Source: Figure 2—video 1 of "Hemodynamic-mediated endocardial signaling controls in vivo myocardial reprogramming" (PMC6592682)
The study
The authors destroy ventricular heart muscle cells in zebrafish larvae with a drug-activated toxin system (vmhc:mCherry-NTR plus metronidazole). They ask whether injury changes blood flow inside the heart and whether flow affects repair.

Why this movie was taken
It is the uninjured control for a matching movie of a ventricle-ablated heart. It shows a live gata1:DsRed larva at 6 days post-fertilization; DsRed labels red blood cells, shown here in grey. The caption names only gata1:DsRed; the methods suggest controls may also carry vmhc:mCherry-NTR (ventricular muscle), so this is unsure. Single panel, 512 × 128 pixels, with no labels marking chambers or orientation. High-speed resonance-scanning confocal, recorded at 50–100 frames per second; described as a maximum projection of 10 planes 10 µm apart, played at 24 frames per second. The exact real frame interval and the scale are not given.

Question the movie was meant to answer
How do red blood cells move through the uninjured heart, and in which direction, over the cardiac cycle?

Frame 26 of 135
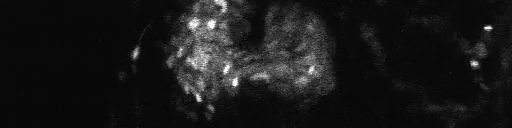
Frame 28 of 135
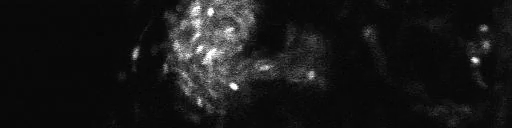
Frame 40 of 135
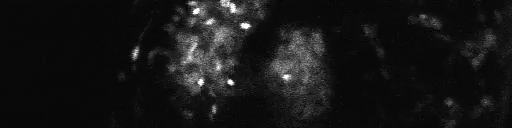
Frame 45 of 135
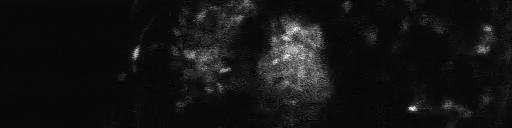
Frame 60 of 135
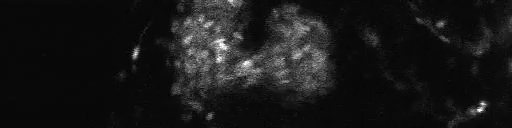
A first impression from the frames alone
The ventricular outflow end brightens before the atrioventricular canal opens, in every beat. Seen: after ejection, signal at the outflow end rises (about frames 15-18, 49-53, 82-87 and 116-121) while the ventricular body changes little and no clear stream crosses the canal. In the last beat a faint bridge is present by frame 121, so the overlap there is closer. Inference: some blood may slip back from the outflow tract before its valve closes, which would matter as a baseline when injured hearts are scored for reversed flow. The alternative is that blood or tissue moves into focus as the muscle relaxes. No cell was followed back in.

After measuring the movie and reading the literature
Outflow end brightens early; cause not settled
In all four beats filmed in one healthy larval zebrafish heart, the exit end of the pumping chamber brightens before blood arrives from the atrium, but the movie cannot show whether blood leaked back or the relaxing heart simply moved blood into view.

What cannot be tested comes first. The outflow valve lies outside the picture: the printed outline of this view is open at the top. My motion measures gave wrong-signed values during fast ejection, which should have been their positive control, so they cannot rule out a quick return of blood. Tracking corrected for wall motion was not done.

What is seen is firm but small: four of four beats in one heart. After each ejection the outflow end brightens 2.0 to 3.1-fold while the atrioventricular canal is at its darkest and the ventricular body hardly changes; the canal brightens afterwards. Flat background and removal of repeated frames rule out simple display effects. A second control recording shows the same order in both its beats, weakly in one, though drawn arrows disturb its intensities.

Signal truly enters the view: a wide strip doubles and the larger region gains 17-29%, in four of four beats. The question is from where. The outflow limb swings left by about 20 pixels in each beat. During the rise the slow motion points towards the outflow in 14 of 17 intervals and left in 15 of 17. The arrows in the second control movie also point mostly outward then. A relaxing heart bringing its own blood into the cropped field fits this, at about 52%.

Several results speak against that reading. The wide strip contains most of the swing yet still doubles. Apparently trapped cells hardly move in beat 1, and the body shifts only 1-2 pixels per interval. At the onset the pooled score for inward motion exceeds every mismatched-beat value at two phases, although only beat 1 carries it, one of four. In that beat one bright object may be a cell coming back, but the link spans about 25 pixels in a single step. Inward arrows also appear in the second control movie around end ejection. True backflow stays at about 27%.

The paper states forward flow throughout in controls. Fig 2C' nevertheless plots a slightly negative control ventricular flow, mainly during atrial contraction; just after systole it is positive. Figure 2-figure supplement 1, a flow schematic, was not opened because the calls ran out.

Outflow reversal is known in younger zebrafish larvae and was no longer seen at 144 hpf, the age used here; medaka show it at 13 dpf. What is left as new is a brightness change at a cropped edge. It is a caution against scoring reversed flow there by brightness, not evidence of a leaking valve.

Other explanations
1) True backflow across the outflow valve, about 27%.
For: signal enters while the canal is dark, 4 of 4 beats; in beat 1 a bright object at (250,6) in frame 13 and one at (232,22) in frame 15, then (232,25) and (228,28), could be one returning cell; inward score above null at phases -1 and 0. Arrows into the ventricle occur in the control PIV movie at frames 13-19 and 79-82, around end ejection, just before its brightening.
Against: the 13-15 link spans about 25 px in one unique interval and may be two cells; onset excess in only 1 of 4 beats; Fig 2C' control ventricular flow is still positive just after systole (by eye); PMC6779468 saw no outflow reversal at 144 hpf.

2) Dim flow through the canal or at another depth, about 10%.
For: projection, dim cells. Against: canal box at its minimum, body nearly unchanged.

3) Display scaling, bleaching, repeated frames or noise, under 2%.
Against: flat background, 4 of 4 beats, duplicates removed.

4) A mixture of motion and a small return, about 9%.

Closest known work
Nearest, PMC6779468 (passages opened): red cells tracked through the zebrafish outflow tract; flow is bidirectional until functional leaflets emerge at 144 hpf, when reversing flow was no longer seen. Same: larval zebrafish, gata1:ds-red cells, outflow end. Differs: it images the valve. Left as new: only a brightening at the field edge at 6 dpf (= 144 hpf), 4 beats, cause unproven.

PMC11346936 (passages opened): medaka, 0.3 mm/s retrograde flow from bulbus to ventricle near end systole at 13 dpf. Differs: species, age, outflow visible.

PMC2773122 (abstract only): atrioventricular reversing flow before valves mature. Differs: at the other valve.

PMC3790852 (passages opened): zebrafish heart shear; no outflow backflow result in the passages seen.

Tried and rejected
- Narrow outflow box alone: could reflect only the swing, so a wide strip and larger region were added.
- Single-pair block matching and optical flow: erratic or wrong-signed in fast ejection, steady only for slow atrial motion (NCC about 0.7-0.85). Positive control failed for fast flow, so no absence of backflow is claimed.
- Pooled correlation: left half up-left at first; right half (+3,-4) at phase 0, then up-left. The phase-0 and phase -1 inward excess beats the null but is carried by beat 1.
- Linking the frame 13 and frame 15 objects: plausible, not provable.
- Ablated movie: no clear ejection to align. 2-dpf bright-field: different age, no red-cell label.
- Needed but not run: wall-motion-corrected tracking. Not possible here: valve leaflets in view, faster frames.

